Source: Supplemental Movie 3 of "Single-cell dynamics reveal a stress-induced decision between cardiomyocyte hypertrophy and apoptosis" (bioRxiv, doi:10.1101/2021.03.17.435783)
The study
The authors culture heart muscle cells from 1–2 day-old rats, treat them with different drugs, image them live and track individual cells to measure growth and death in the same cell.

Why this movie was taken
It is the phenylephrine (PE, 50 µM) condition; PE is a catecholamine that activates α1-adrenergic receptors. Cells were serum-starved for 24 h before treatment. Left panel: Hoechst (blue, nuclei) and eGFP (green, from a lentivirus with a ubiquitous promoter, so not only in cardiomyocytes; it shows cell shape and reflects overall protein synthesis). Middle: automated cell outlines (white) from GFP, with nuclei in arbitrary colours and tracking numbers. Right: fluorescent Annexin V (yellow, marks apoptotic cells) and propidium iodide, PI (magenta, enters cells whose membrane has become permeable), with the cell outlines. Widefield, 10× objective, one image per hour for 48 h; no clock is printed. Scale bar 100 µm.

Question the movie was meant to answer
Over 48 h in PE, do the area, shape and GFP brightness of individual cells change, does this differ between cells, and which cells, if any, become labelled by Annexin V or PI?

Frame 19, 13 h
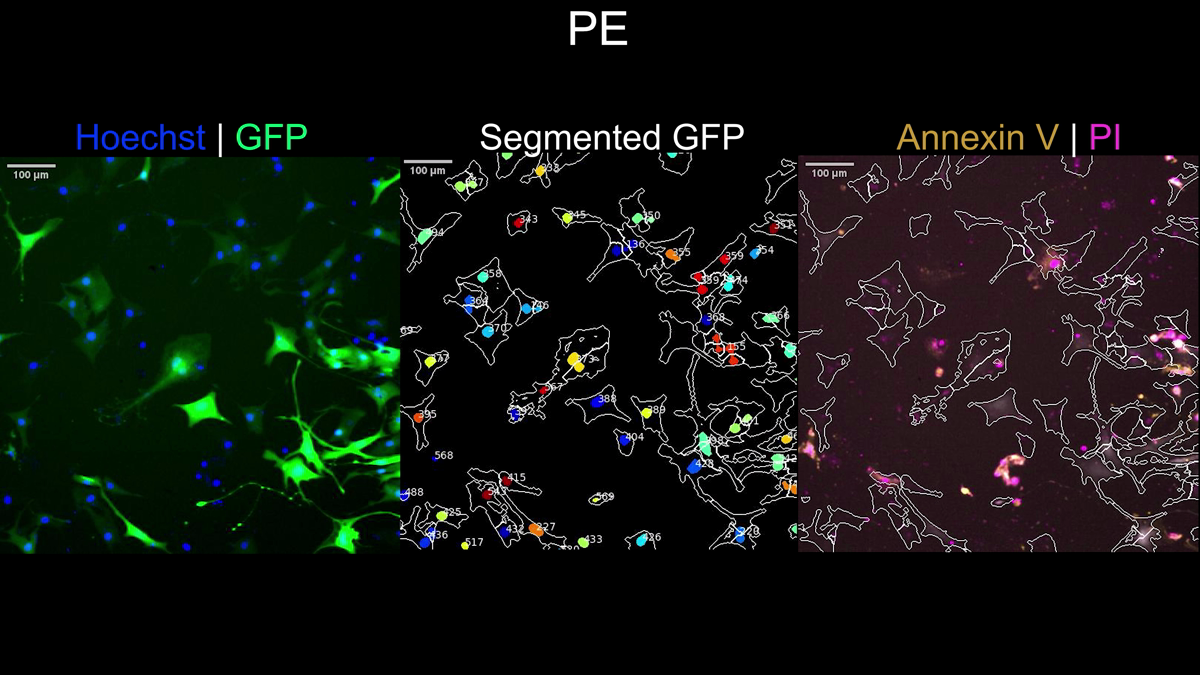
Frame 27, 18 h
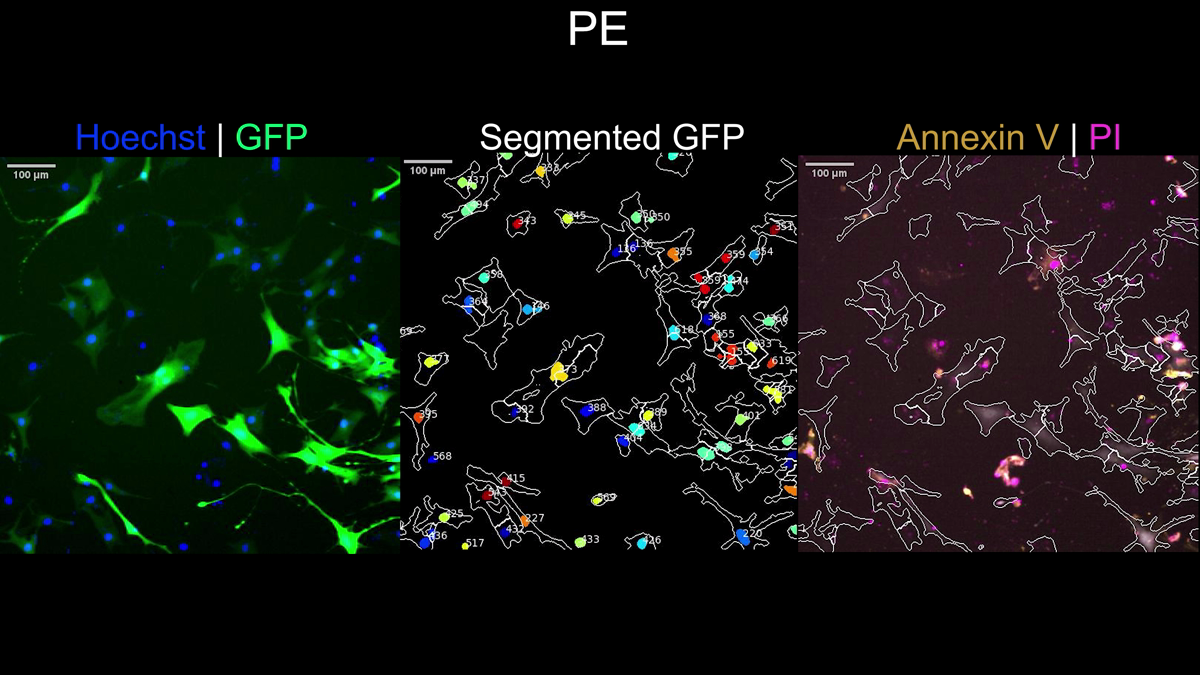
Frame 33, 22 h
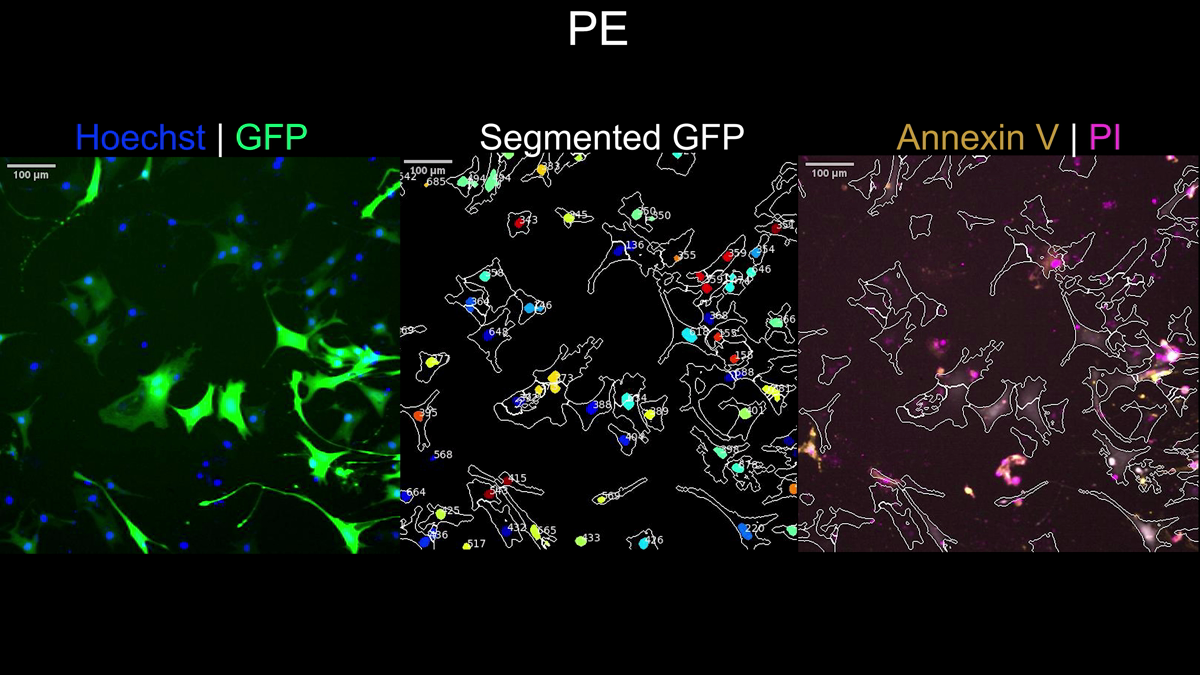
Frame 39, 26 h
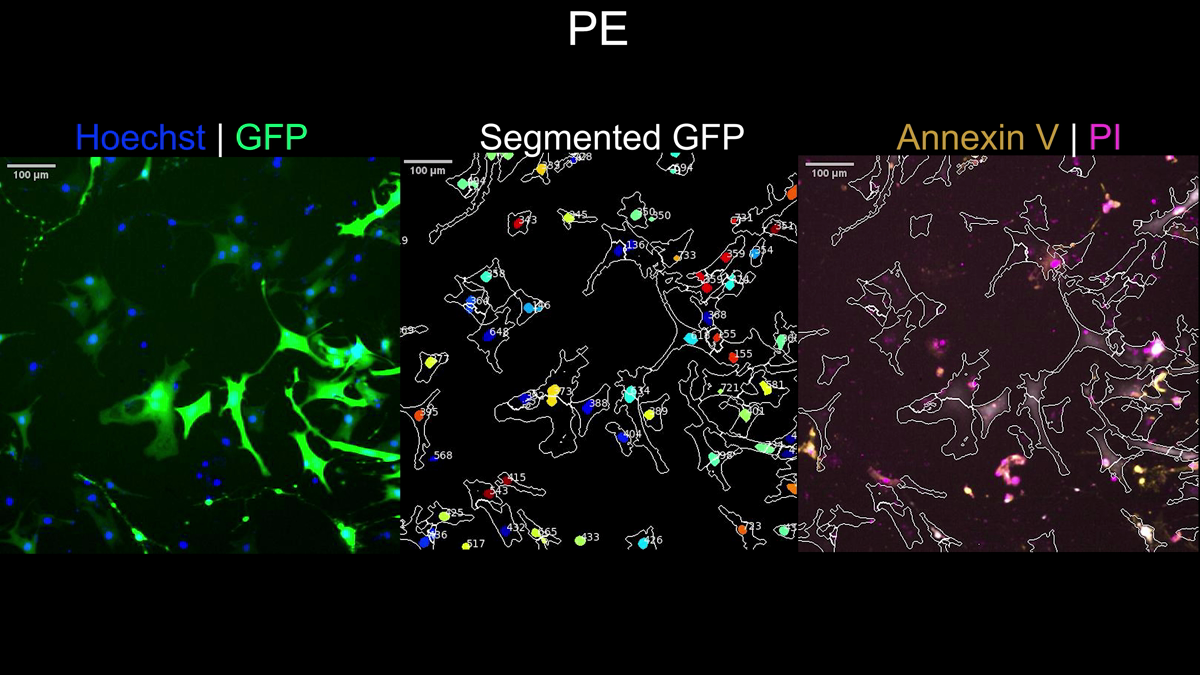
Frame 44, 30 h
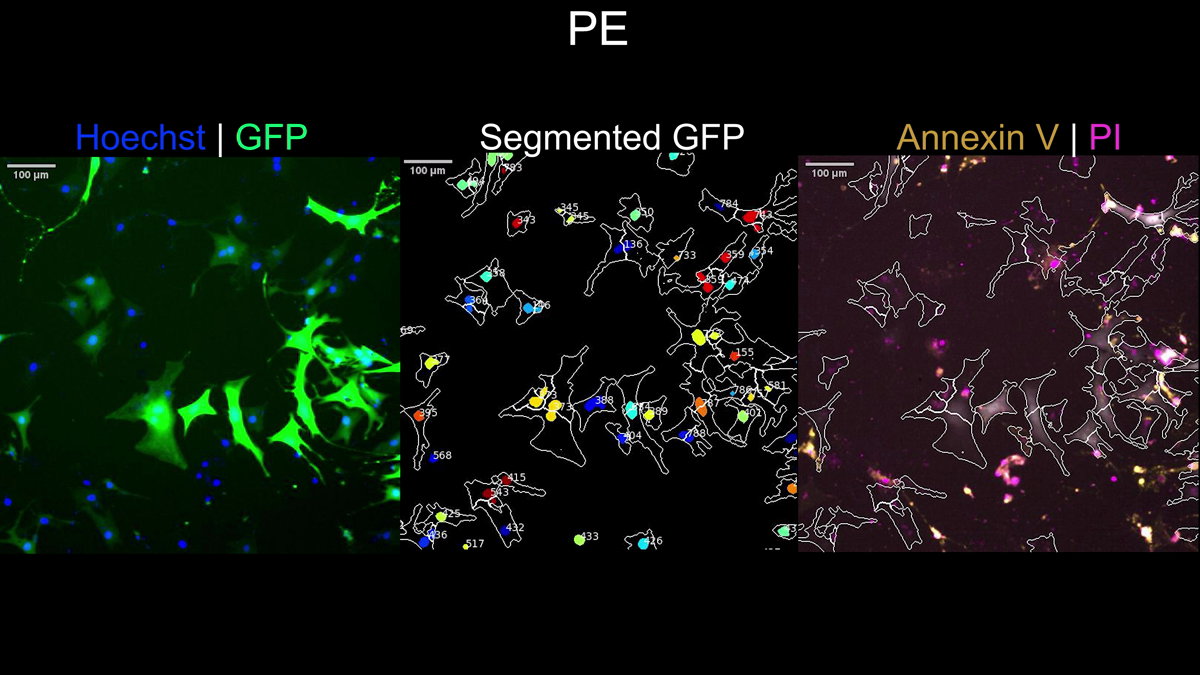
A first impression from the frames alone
A tail tip stays anchored for about a day, then the cell returns to that spot. At 13-18 h the star-shaped cell has an arm reaching away from the cluster. The arm's end stays at nearly the same place until about 40 h, becoming a bright bulb on a bowed thread while the body shifts away and forks. At 41-42 h the cell's new long front reaches almost exactly this point, and by 44 h it has passed it. The notes describe the migration but not the fixed anchor or the return. An unreleased adhesion could act as a tether, or as a track of adhesive material that guides protrusion back. Known: migrating cells can leave retraction fibres and deposited matrix, and can reuse their own tracks. Inferred: that the tail guided the return here. Chance reversal in an open space remains possible.

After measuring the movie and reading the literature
A cell crawls back to its own tail
In one movie, one bright crawling cell of unproven type left its tail tip nearly in place for about a day and then grew a new arm back to that spot, but a neighbour had just died along the same way, so whether the tail guided it is untested.

The return is seen in one cell, once. That the tail guided it is untested: matched random targets over many cells, adhesion imaging and thread cutting are all missing.

A bright star-shaped cell beside the crowded cluster sends an arm up and left. At 12.5 h the arm ends some 85 µm short of the later anchor; it arrives at 14-15 h. From then to 40 h the brightest tip pixel keeps its lateral position in 26 of 26 distinct frames, within a narrow search window; a connected trace agrees in 16 of 26 and fails or ends elsewhere in the rest. The tip is not motionless: it creeps 30-45 µm along its own axis and is close to fixed only from about 33 to 39 h. The body meanwhile moves right and up, drawing out a bowed thread that remains continuous with this cell in frames 49-53. Drift is under 2 px from frame 14.

At 37-38 h a thick new front heads left. Its distance from the old tip falls from about 115 to 15 µm by 41 h, stays there for about two hours, and by 44 h the cell covers the spot.

The front does not retrace the thread. It takes the chord, which a dim neighbour's process had occupied. That neighbour is Annexin V-positive at 36 h, and its process ended about 20 µm from the tail tip. The front lies within 3 px of the strand line at 39-40 h but 9-13 px off in the other four of six frames. Open space or debris therefore predicts nearly the same arrival point, without being shown to cause it, and chance also remains.

Counts elsewhere do not favour a special anchor effect. Of four tails in this movie judged by eye, one was reached by a new front, one re-expanded, and two were not revisited; in 100 µM isoproterenol none of two was. One DMSO cell went back along its tail once, then moved off on another path. Re-entry of old ground is 1.1-1.3 times that of new ground here, 2-3 times in DMSO, and below one in 100 µM isoproterenol, dominated by few cells.

The source text, Figures 1, 3 and S6 and the supplement, as read, treat growth and death, not migration. GFP marks any cell type, so the migrating cell may not be a cardiomyocyte (inference). Return to self-laid footprints and long-lived anchored membrane tracks are published. What is left is a single anecdote of known behaviour.

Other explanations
1. Anchored tip or its residue guided the return (first reader). For: closest approach 7 px (15 µm) and then overlap; near the end the front left the strand line; DMSO cell once went back along its tail; footprints attract cells in print. Against: different route from the thread; 2 of 4 tails here and 2 of 2 in 100 µM ISO not revisited; re-entry ratio old:new ground only 1.13-1.27 here and 0.8-0.9 in 100 µM ISO, though 2.0-3.2 in DMSO. About 0.2.
2. Elastic tether pulling the cell back. Against: thread bowed, and a new thick protrusion led. About 0.05.
3. Chance reversal. For: case chosen after the outcome, many cells and arms; by geometry (inference) a straight 80 px excursion into a half-plane hits an 8 px target about 6% of the time. About 0.25.
4. Thread of another cell, or drift: not supported.

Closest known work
Nearest: PMC8257581 (passages opened). MDCK cells leave fibronectin and laminin footprints, tend to polarise toward visited ground and oscillate. Same: return to own earlier ground, then overshoot. Differs: epithelial cells, patterned or conditioned surfaces, population statistics. Left as new here: only one instance in a neonatal rat heart culture in which a new front reached a persisting tail tip by another route; no mechanism.
PMC10431708 (passages opened): fibroblasts leave anchored membrane tracks, stable for days, followed by cancer cells. Differs: another cell reads the track.
PMC8956187 (abstract opening only): self-made contact guidance. PMC9950420 (abstract opening only): swellings on retraction fibres.

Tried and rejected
- Drift and repeated frames as cause.
- Automatic body tracking jumped to the touching neighbour; discarded.
- Topmost-pixel tip detection was noisy; the connected trace failed in 10 of 26 frames.
- Annexin bead detection flipped between two beads, near (272,290) and (272,279), and picked up white outlines in some frames; strand intensity rose (50-67 at frames 49-51, 82-108 at 53-59) but outlines may add to it.
- Occupancy test: ratios differ in sign between movies, pixels are not independent, no error model, top 60 px of the main panel omitted.
- Correction to my earlier draft: the unvisited tail belongs near (195,355), to the large dim cell, and the DMSO cell's upward return did not follow its old thread.
- Searches on fusion, reversal and cardiac cells found nothing closer.

